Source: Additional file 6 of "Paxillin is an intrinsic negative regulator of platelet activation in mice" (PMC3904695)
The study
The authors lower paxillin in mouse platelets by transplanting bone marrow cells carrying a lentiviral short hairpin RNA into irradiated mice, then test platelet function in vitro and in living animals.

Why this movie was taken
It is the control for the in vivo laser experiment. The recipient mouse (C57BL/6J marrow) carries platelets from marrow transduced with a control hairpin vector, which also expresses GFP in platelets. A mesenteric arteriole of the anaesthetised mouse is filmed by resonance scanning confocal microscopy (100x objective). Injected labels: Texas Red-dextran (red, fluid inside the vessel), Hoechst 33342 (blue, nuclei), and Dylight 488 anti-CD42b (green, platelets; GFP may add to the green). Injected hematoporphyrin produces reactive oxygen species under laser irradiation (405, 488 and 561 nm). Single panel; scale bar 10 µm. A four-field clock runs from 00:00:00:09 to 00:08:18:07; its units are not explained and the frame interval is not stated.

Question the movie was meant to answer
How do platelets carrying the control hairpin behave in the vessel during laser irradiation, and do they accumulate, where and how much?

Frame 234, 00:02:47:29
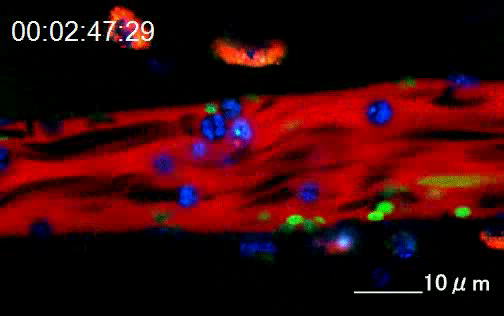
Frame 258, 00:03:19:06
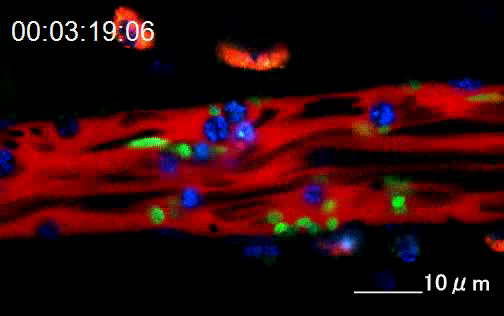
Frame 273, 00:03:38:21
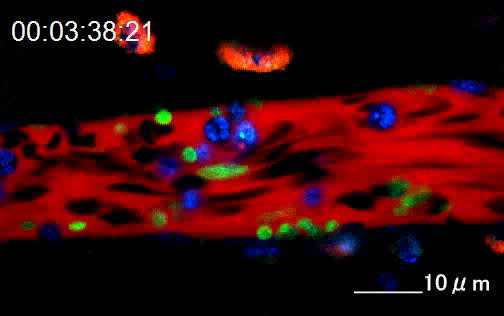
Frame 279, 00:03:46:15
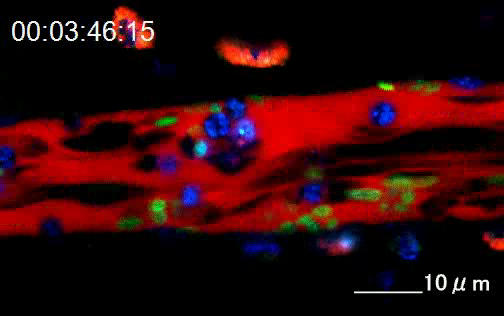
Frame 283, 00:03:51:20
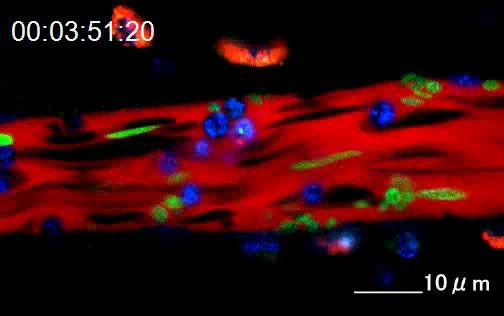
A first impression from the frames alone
A pocket of compact red-cell shadows beside the leukocyte cluster suggests a slow-flow zone that collects few platelets. Seen: in many views (for example frames 214, 225, 247, 273, 280, 291, 309 and 312) red-cell shadows in this pocket are short, crisp and crowded, while elsewhere they are drawn into long streaks. Platelets seldom stay here until after about frame 367, although the opposite wall is accumulating them. Inference: arrested leukocytes may create a local low-velocity pocket. If so, slow flow alone is not enough for platelet accumulation, which points to local surface chemistry or to a need for higher shear.

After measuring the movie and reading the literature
Slow edge flow, not a platelet-free pocket
In one vessel, red cells just upstream of a clump of stuck white cells look somewhat less stretched than at most other wall sites, but this was so from the start, shrinks when crowding is matched, and platelets do stop there, so it does not show what platelets need.

The claim is that arrested white cells shelter a slow pocket on the upper wall and that platelets nevertheless stay out, so slow flow is not enough to gather them. Velocity cannot be measured here, there is one vessel, and the other movie has no comparable cluster.

Rolling nuclei drift left to right, so the pocket is probably upstream. At equal distance from the wall, red-cell shadows in frames 192-345 are shorter in the pocket (2.20 um) than at the two downstream sites on the same wall (3.2 and 3.3 um). View by view this holds in 60 and 64 of 92 views, and in 58-61 of 92 against three lower-wall sites; against a fourth it is 45 of 92. Much of the striking contrast is with the vessel centre (about 5.3 um), as slow wall flow would give.

Several results narrow this. Outlined shadows show no pocket effect, being shorter there in only 29 of 91 views. The pocket is also more crowded. When views are matched for dark area, it no longer separates clearly from the nearest downstream site or one lower site, another lower site is shorter, and three of six remain longer. The feature does not begin at frame 192: it is 2.29 um at the start and 2.31 at the end, while the far upper wall lengthens and shortens again. Along the wall the minimum lies beside a second, rolling leukocyte, not the cluster.

One layer deeper, shadows shorten towards the cluster. Over the longer distance the interval excludes zero in two of three periods, over the shorter in one of three; a shifted mask does not create it. A modest slowing before an obstacle is a natural reading, but the cause is untested. Length stands for speed only if the slow scan axis follows the vessel. Combing supports this clearly in one static structure, and scan settings are unknown.

The platelet argument fails as stated. In 192-345 the pocket had 3 arrests, the two downstream upper sites 1 and 2, and lower regions 3-8. Lasting cover in the pocket was low then (0.00-0.20%), below the far upper wall in 271-345 (5.37%), which favours the reader; it rose to 1.4-2.0% later. Flow, crowding, injury and time are confounded, so neither surface chemistry nor a shear requirement follows.

The paper's Figure 6 shows this vessel but plots thrombus area only, and the passages read contain no flow measurement. The nearest papers opened explain the optics or platelet deposition in a stenosis chip. What remains is a weak, ordinary effect in one vessel.

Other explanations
1) Crowding or cell orientation without any slowing (about 25%). For: pocket dark area 0.39 against 0.16-0.31 elsewhere; matching removes the clear difference from upper x 265-365 and lower x 400-500. Against: three sites remain longer after matching; within the pocket darkness does not track Hx (rho -0.12, p=0.27).
2) Leukocyte cytoplasm or masking read as compact cells (about 10% as main cause). For: wider halo masking raised x 50-110 from 1.44 to 1.76 um. Against: it did not remove the difference; shifted mask did not create the deeper trend.
3) A change elsewhere in the vessel makes the pocket stand out after 192 (adds to the main reading). For: pocket steady at 2.2-2.3 um while the far upper wall went 2.35, 3.31, 2.31. Cause untested.
4) A true stagnant or recirculating pocket (about 4%). Against: consecutive-view red pattern r=0.07 in the pocket, and 0.10 in lower left, so cells are largely exchanged between views. Views about 2 s apart cannot exclude a slow eddy.
5) Chance or measure-specific difference in one vessel (about 6%).

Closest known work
Nearest opened: PMC6610068 (passages): apparent red-cell size depends on cell speed and scan direction. Same optical principle; line scans in brain vessels, no leukocytes or platelets. PMC3806794 (passages): platelet aggregates form in the downstream deceleration zone of a micro-stenosis, and disturbed flow is noted beside aggregates. Same theme of local flow and platelets; a chip without an arrested leukocyte, and deposition is downstream. PMC8819951 (passages): granulocytes moving among thrombi at low shear; no red-cell shape or pocket. PMC5760268 (keyword look, no match). PMC2740820 (search listing only): leukocyte margination in channels. Left as new: only this one in vivo arrangement, upstream of a leukocyte cluster, with speed unmeasured. Six searches; not finding it is not proof of novelty.

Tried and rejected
First straightening (wrong wall) redone in a check. First S7 wall fit redone in a check. Tracking red cells between views: almost no shared pattern. Object length: no pocket effect. Earlier statements withdrawn: that the pocket has no fewer platelets than the downstream upper wall before frame 270 in area terms (it is 0.00 against 0.12-0.19% in 192-270), that this wall looked equally uninjured (not measured), and that the combing is general (clear in one structure only). Crowding match and per-view counts added.

